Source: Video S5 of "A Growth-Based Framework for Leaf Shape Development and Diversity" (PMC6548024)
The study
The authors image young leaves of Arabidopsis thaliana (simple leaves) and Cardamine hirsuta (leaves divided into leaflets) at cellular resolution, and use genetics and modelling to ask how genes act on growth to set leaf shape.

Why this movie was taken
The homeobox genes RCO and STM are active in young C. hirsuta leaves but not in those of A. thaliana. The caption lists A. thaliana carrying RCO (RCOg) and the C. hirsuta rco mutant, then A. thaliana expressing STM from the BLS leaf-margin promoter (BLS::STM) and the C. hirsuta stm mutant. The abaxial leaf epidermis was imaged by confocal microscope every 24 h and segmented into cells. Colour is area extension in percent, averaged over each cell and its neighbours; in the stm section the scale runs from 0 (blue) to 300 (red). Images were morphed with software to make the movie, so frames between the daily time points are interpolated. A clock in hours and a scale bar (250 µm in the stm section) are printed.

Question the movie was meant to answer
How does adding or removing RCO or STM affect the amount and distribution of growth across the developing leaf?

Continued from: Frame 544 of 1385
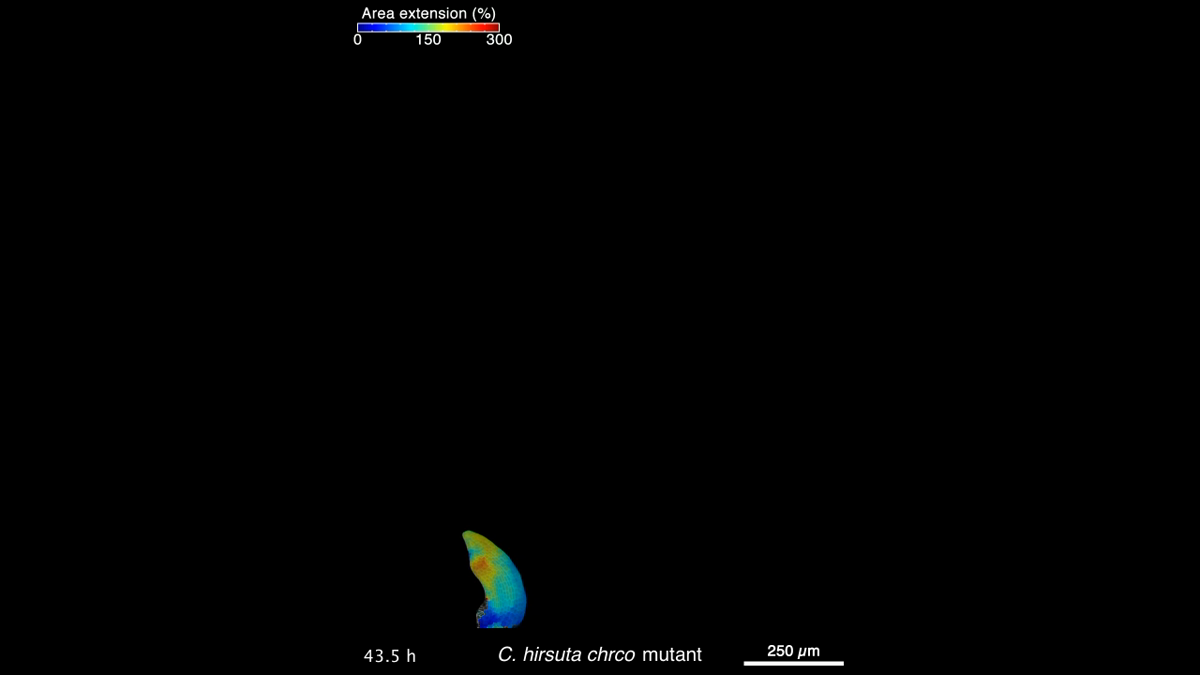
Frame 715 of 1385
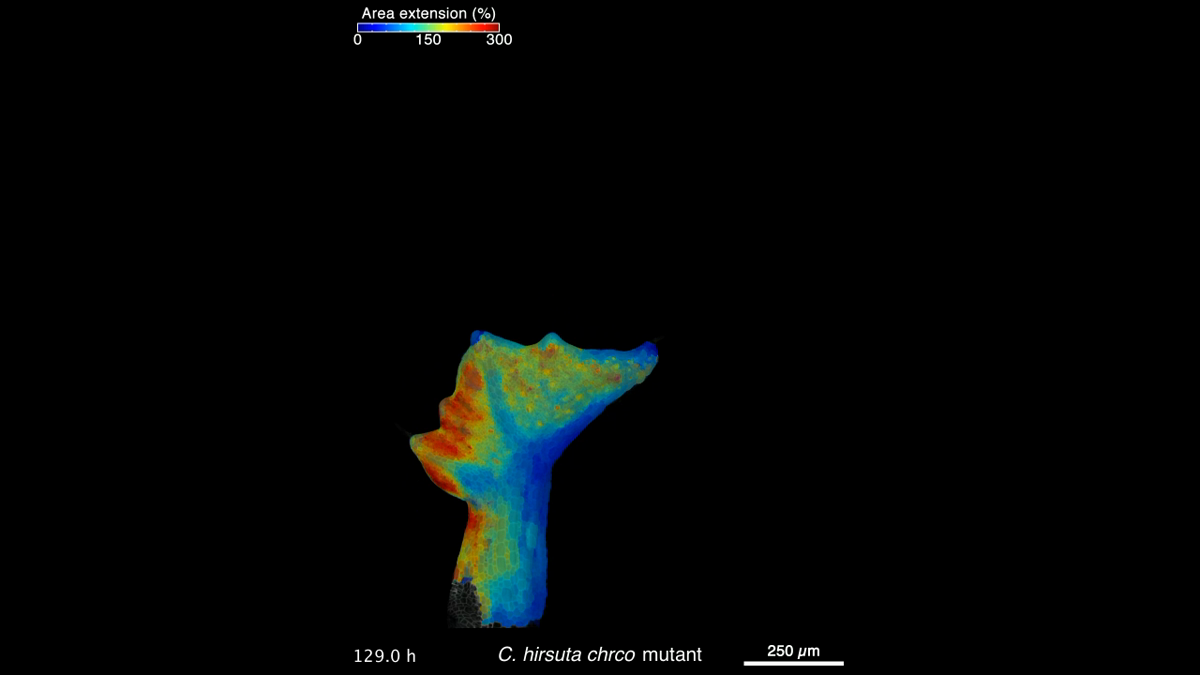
The *rco* mutant leaf makes successive outgrowths but keeps them joined in one lobed blade. By 72 h a second focus, near 260–300%, lies below the first, and a third sits beside the stalk; the third fades by 96 h without bulging. New bulges then flank the first outgrowth, one toward the tip by about 84 h and one between the first two by 96 h, so initiation is not simply base-ward. By 115–129 h the basal lamina grows at about 200–300%, with fast tissue spanning several lobes and much of the shallow margin between them.

The margin between the first two outgrowths already extends about 180% or more at 72 and 96 h. In a wild-type *C. hirsuta* leaf from the same study, the inner end of the cleft reaches only about 60–130% at those times. This supports my expectation that intervening margin keeps pace without RCO.

The leaf tip slows first, and the first lobe's tip only after 96 h, yet distal lamina still extends about 125–180% at 129 h, when the RCO-carrying leaf's distal half had slowed. STM may prolong growth, but starting stages and species differ. Scattered fast spots probably mark stomatal lineages.

The slow strip looks increasingly like midrib, with slower branches, probably lateral veins, entering the lobes. Faster lamina beside it probably helps reverse the leaf's bend, while the stalk below elongates into a likely petiole.

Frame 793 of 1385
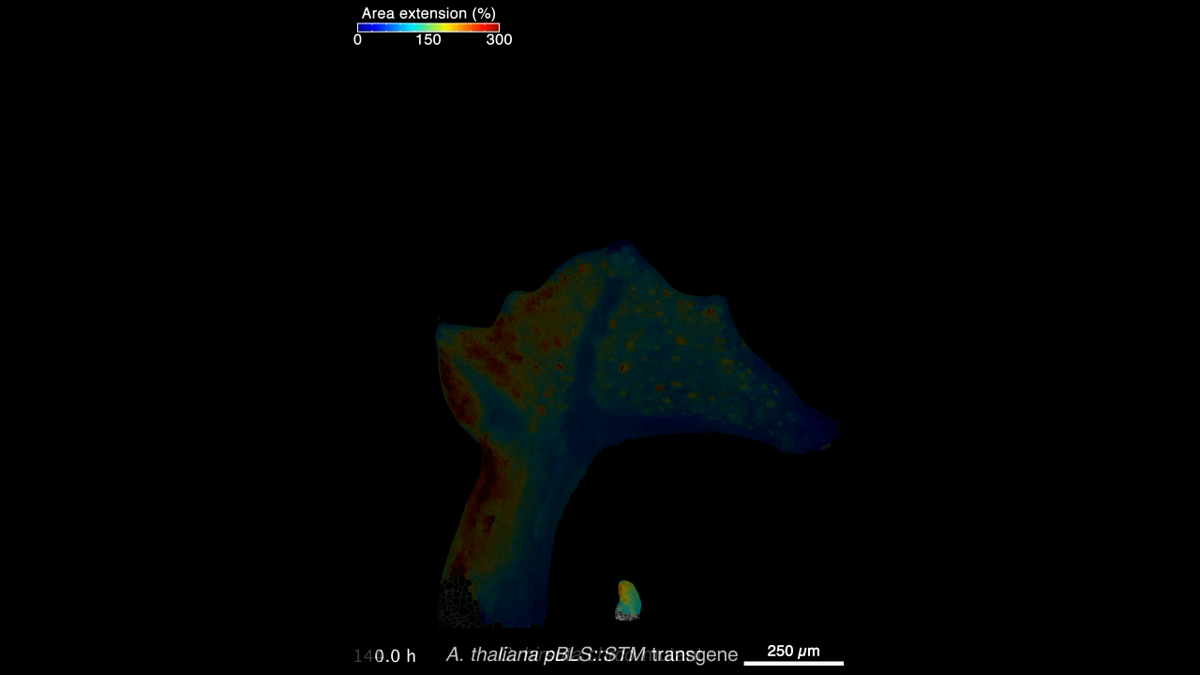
The *rco* mutant leaf matures from its tip while its base keeps growing, so by 144 h the blade spans about 1 mm, up from roughly 0.6 mm at 129 h. Distal lamina slows to about 90–130%, and the small fast spots now stand out because the pavement around them has slowed, supporting stomatal-lineage cells that finish expanding later.

Basal lobes stay near 200–300%, and so does the flank of the stalk just below the lowest lobe. An outgrowth's basal flank is where RCO would be expected to repress growth, but a wild-type *C. hirsuta* leaf from the same study also exceeds 250% just below its lateral leaflet at a later stage, so this fast flank is not specific to losing RCO. The slow midrib opposite it probably helps curve the leaf further.

The *A. thaliana* BLS::STM primordium then appears at 0.0 h, about 105 µm long. One distal side extends about 210–225%, the remainder roughly 120–175%. No STM effect can be judged yet, since STM should show mainly as growth that lasts longer.

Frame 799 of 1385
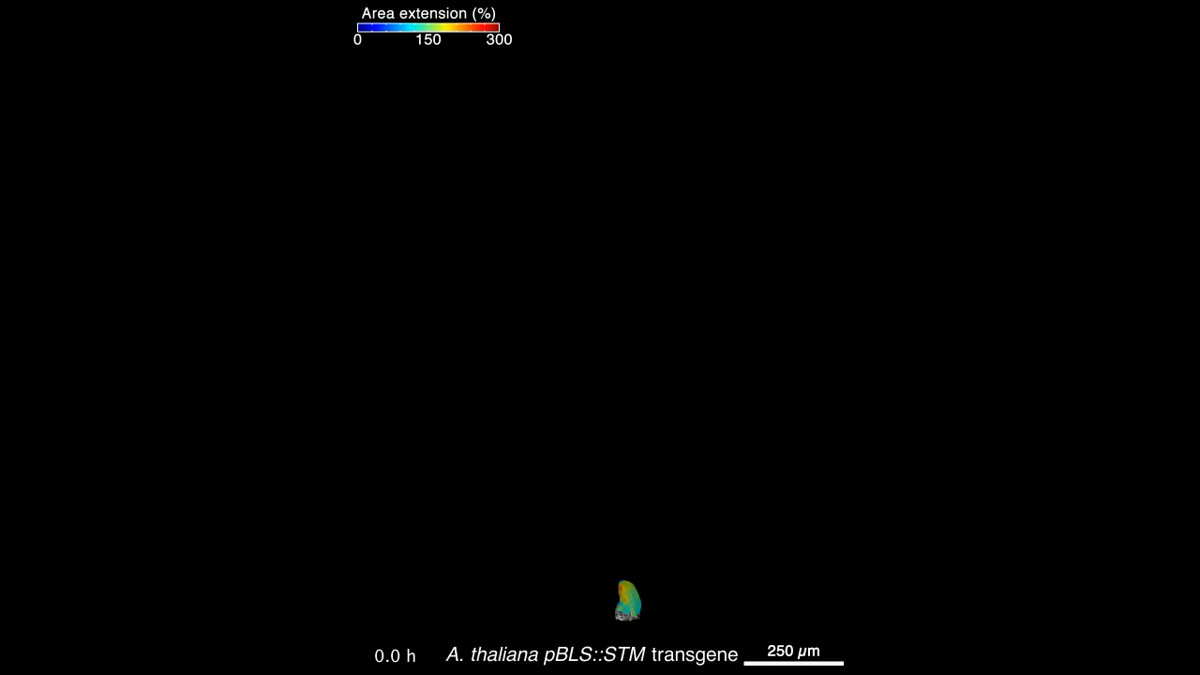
The BLS::STM leaf has not grown in this interval: the clock stays at 0.0 h, and the primordium keeps its size, smooth margin and pattern, with one distal side extending fastest, while the *rco* mutant leaf fades from view.

Its starting state still helps frame the test. It extends mostly about 120–200%, below the near-300% of much of the similarly small RCO-carrying leaf, which is the same species. STM might already be holding cells in a slower, less differentiated state, but a small difference in stage or leaf, or BLS not yet being active, could explain this equally well. From other work, *A. thaliana* leaf cells normally keep KNOX genes such as STM silenced, and the BLS promoter bypasses that block. If STM delays differentiation here, distal and marginal tissue should still be extending strongly after about 96 h, when the RCO-carrying leaf's tip had slowed to about 40–50%.

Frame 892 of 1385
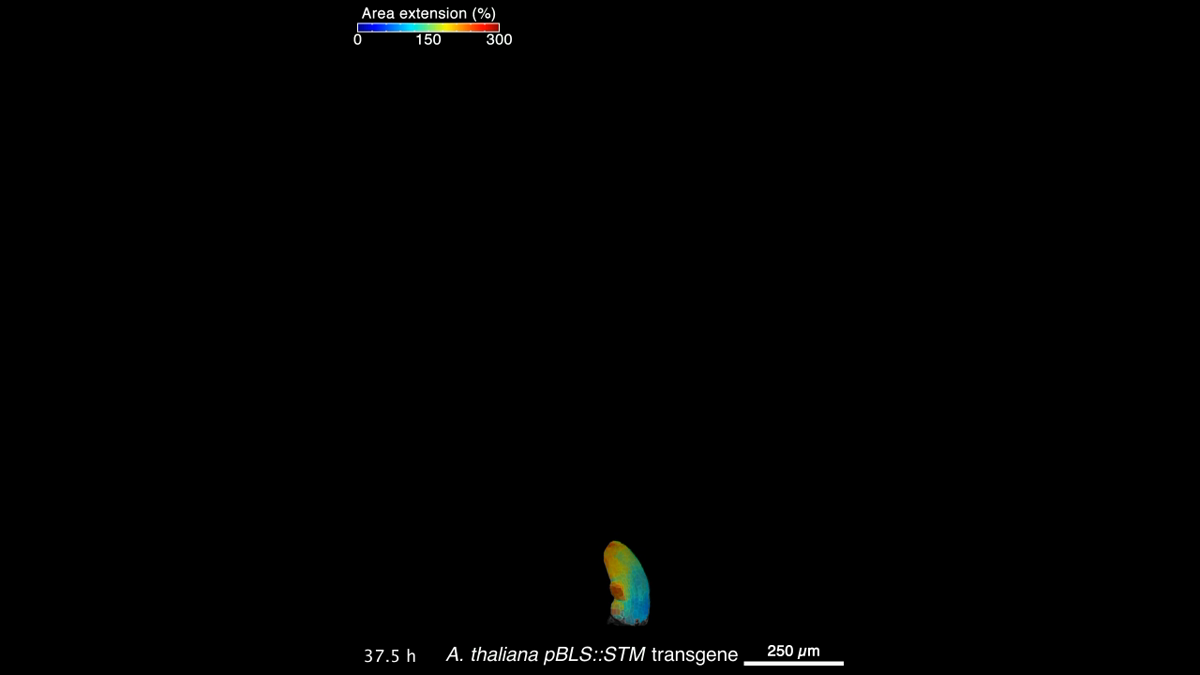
The BLS::STM leaf is moving from side-biased growth to a distinct marginal focus, probably its first outgrowth. The fast strip down its concave flank concentrates by 30–37.5 h into a patch at about 230% low on the margin, where the edge is just beginning to bulge above a slight notch. Auxin accumulation with CUC activity at the boundary could produce this, and STM in the margin may help keep those cells responsive, but none of these is imaged. A second, smaller patch near 200% is appearing on the basal flank below the notch; it could be another margin focus or a stipule.

The focus comes earlier than in the RCO-carrying leaf, whose margin was still smooth at 37.5 h, although this leaf started slightly larger and may simply be older.

The leaf doubles in length to about 210 µm and widens somewhat less. Its tip keeps extending around 200–220%, while the convex side falls to roughly 90–120%, especially near the base, perhaps future midrib and petiole. STM is therefore not raising growth everywhere, and prolonged growth remains to be tested.

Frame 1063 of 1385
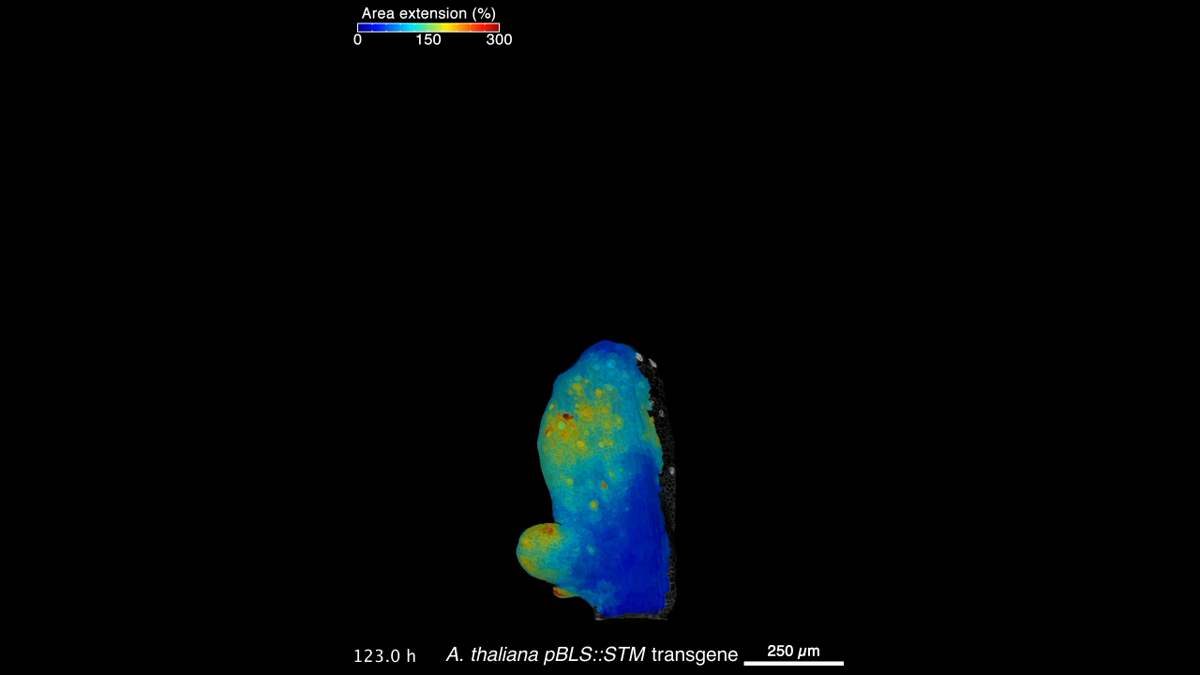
The BLS::STM leaf is building a discrete, leaflet-like outgrowth while its blade first slows and then speeds up again. The low marginal focus exceeds about 250% at 52 to 66 h and swells into a rounded lobe. It still extends roughly 120–180% at 123 h, and a small second focus near 300% emerges just below it by about 94 h. The earlier patch on the basal flank was brief, dropping to about 40% by 72 h. Slower tissue, near 100%, where the lobe meets the blade probably helps keep the two outgrowths distinct.

The blade drops to about 80–100% by 94 h, but its upper-middle region recovers to about 140–180% by 123 h, with fast spots that are probably stomatal lineages. A wild-type A. thaliana leaf from the same study does the reverse, with its blade at about 150–200% at 96 h falling to about 100–150% at 120 h. STM may therefore slow lamina cells but keep them able to grow, although a temporary check in this one plant could also cause a dip. The tip falls to about 55–65%, however, so differentiation is not blocked there. Basal midrib and stalk slow to about 35–50%, so longer growth is regional.

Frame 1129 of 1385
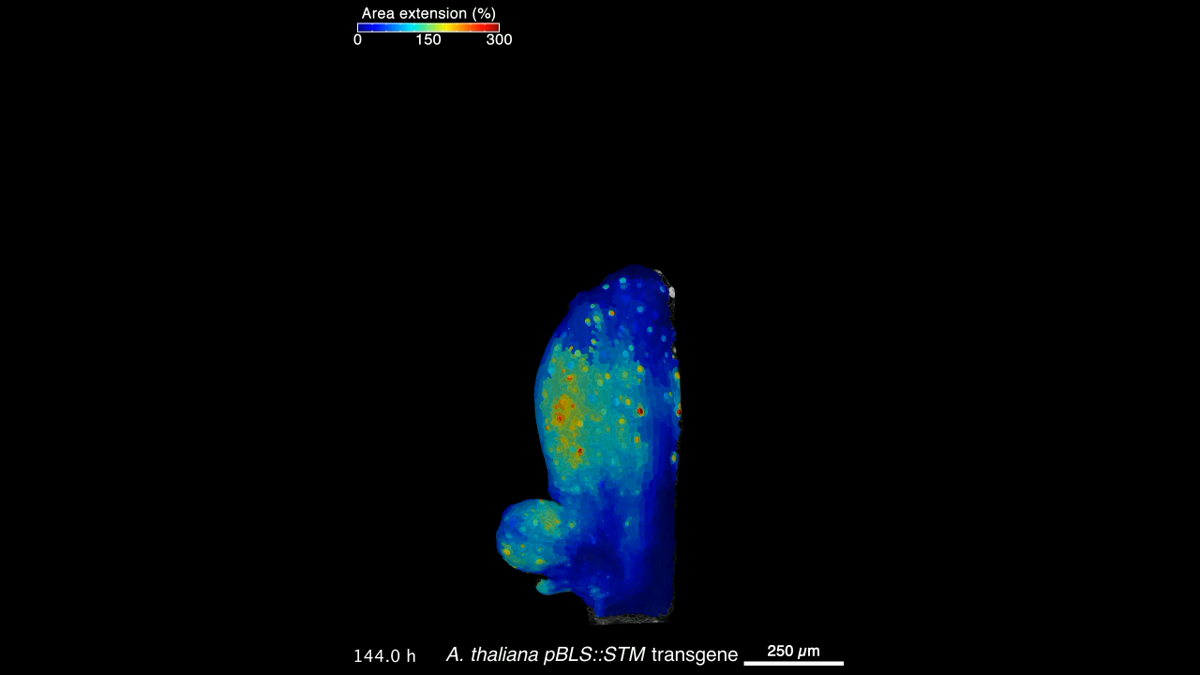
The BLS::STM leaf is differentiating from its tip while a broad mid-blade zone keeps growing, lengthening the leaf from roughly 700 to 900 µm by 144 h. The distal third falls mostly below 50%, leaving isolated faster spots, probably stomatal-lineage cells finishing after their pavement neighbours. Mid-blade lamina still extends about 110–185%, whereas the RCO-carrying leaf's distal half was below 75% at this time, and a wild-type A. thaliana leaf from the same study has only about 40–65% mid-blade. This fits STM delaying differentiation without abolishing its tip-first order, although a slower-developing leaf could look the same.

The fast zone stays about 500 µm above the base while tissue is carried distally, so it has shifted base-ward relative to the cells. Yet it does not reach the base, where stalk and midrib slow to about 30–40%.

The large lobe slows to about 85–120%, and the small second focus drops to about 100%, so my reading of prolonged outgrowth growth needs narrowing: STM does not sustain it equally. The blade's edge also lags its interior, so margin-driven STM may act indirectly there.

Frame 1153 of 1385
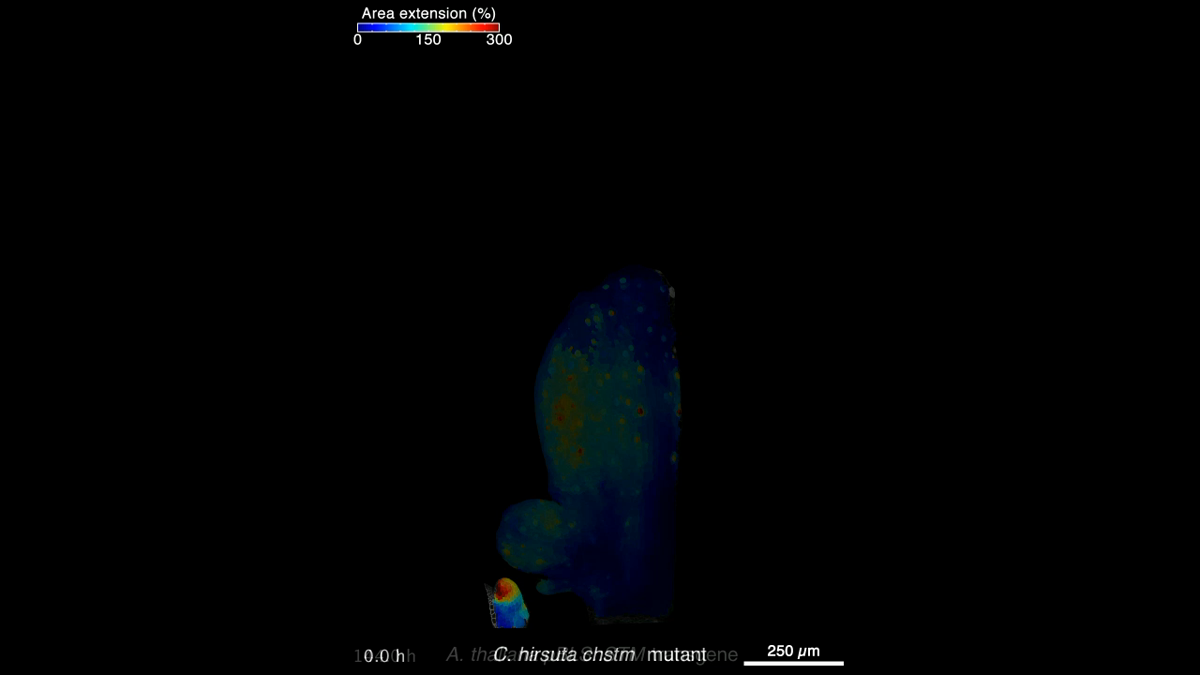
The *C. hirsuta* *stm* mutant leaf begins with a steep growth gradient: in a primordium about 125 µm long, the distal cap extends roughly 250–300%, while the proximal half falls to about 40–80%. High early expansion at the tip therefore does not require normal STM function. The margin is smooth apart from a slight bump on one basal flank, and the slow base probably includes future petiole, as proposed for the other leaves.

The *rco* mutant of the same species started at a similar size with a tip near 150%. Faster tip growth here could mean that cells without STM leave their slow, undifferentiated state sooner, but leaf stage could also explain it. From other work, STM maintains the shoot meristem, so some effects may be indirect.

If STM normally prolongs growth, this tip should slow early and outgrowths should be few, even though RCO should remain intact. The BLS::STM leaf only fades out, without growing further.

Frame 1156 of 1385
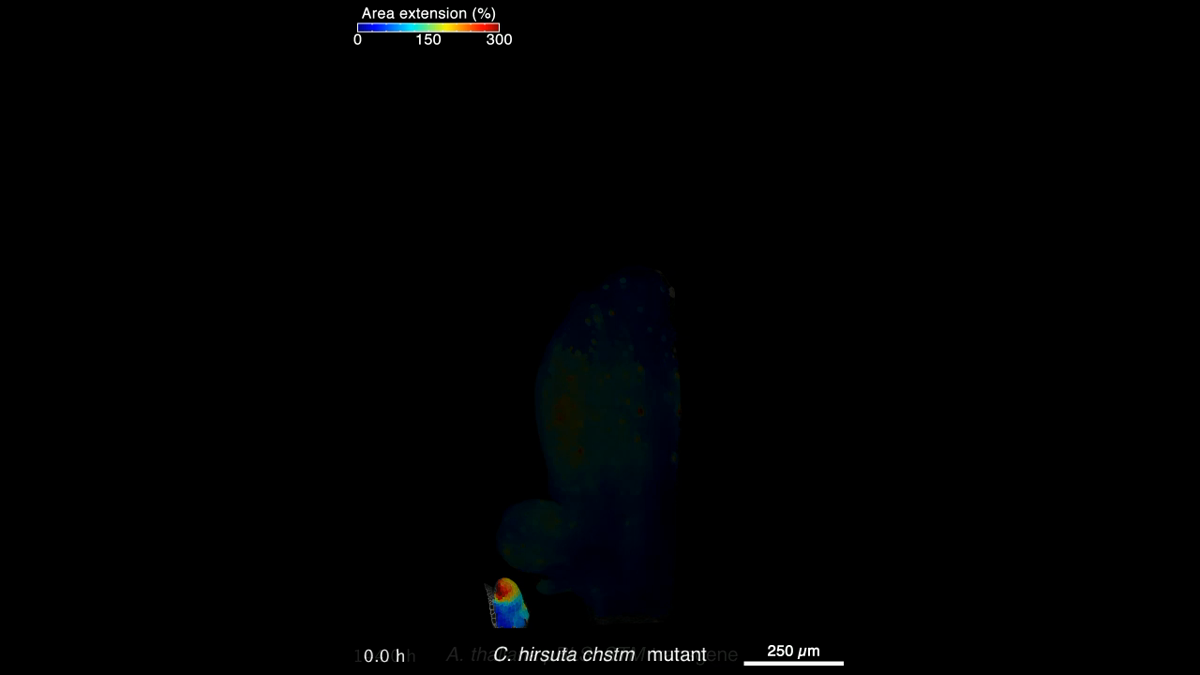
The *stm* mutant leaf has not grown over this interval: the clock stays at 0.0 h, and the primordium keeps its size, outline and steep tip-to-base gradient while the BLS::STM leaf only fades further. There is therefore no new evidence yet on how losing STM changes the duration of growth.

The gradient does say how this shape was made, because each patch is compared with its size a day earlier. A cap that nearly quadrupled while the rest less than doubled now fills about the distal third, so it was probably only about a fifth of this epidermis the day before. It probably becomes distal blade, while the slow base contributes to the stalk. The fastest cells also sit toward one side of the cap, so the tip may be broadening unevenly, though leaf curvature or viewing angle may hide cells on the other side. STM loss should show as this fast cap slowing early, without new growth foci forming along the margin below it.

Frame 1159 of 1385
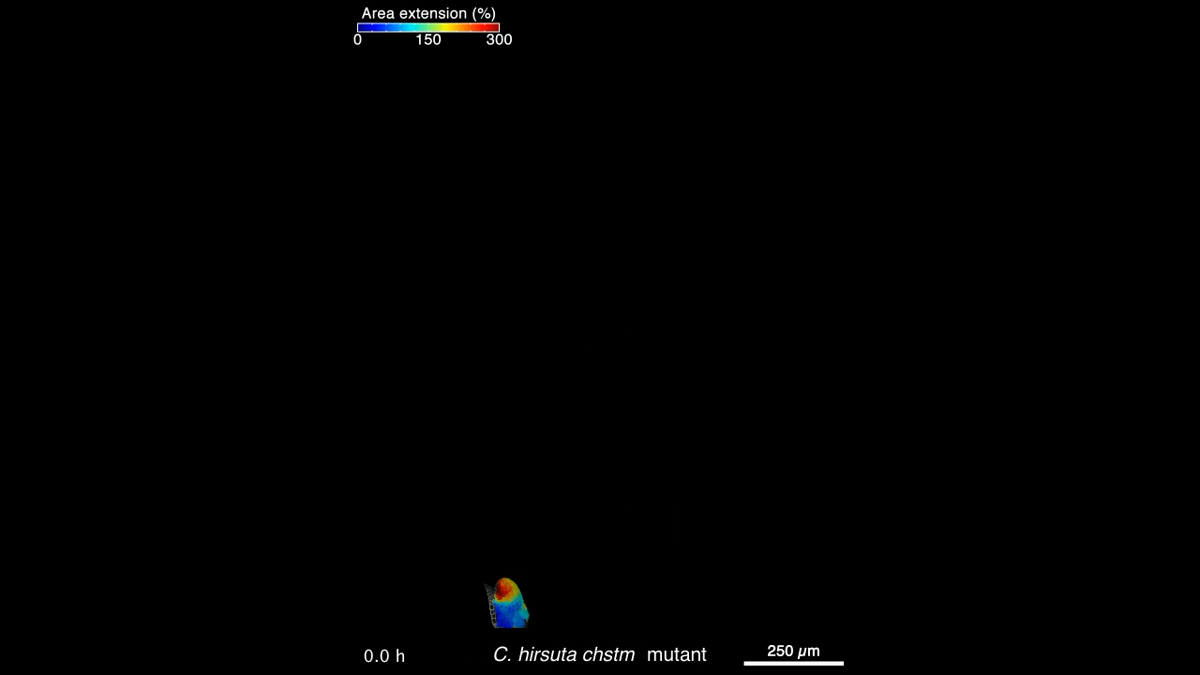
The *stm* mutant leaf has still not grown: the clock stays at 0.0 h, and the primordium keeps its size and its fast distal cap, while the BLS::STM leaf has now gone.

Seen without that overlap, the bump near the base of one flank extends roughly 100–160%, about twice as fast as the tissue beside it (about 40–80%). This could be an early marginal outgrowth, in which case patterning of the margin can begin without normal STM function. It could equally be a stipule, the small appendage that flanks a leaf base (PMC6217736), and the pointed, unmapped structure at the opposite flank could be its partner; or the flank may just be curving out of view. An outgrowth should gain a lasting growth focus as the blade enlarges, whereas a stipule should stay small at the leaf base.

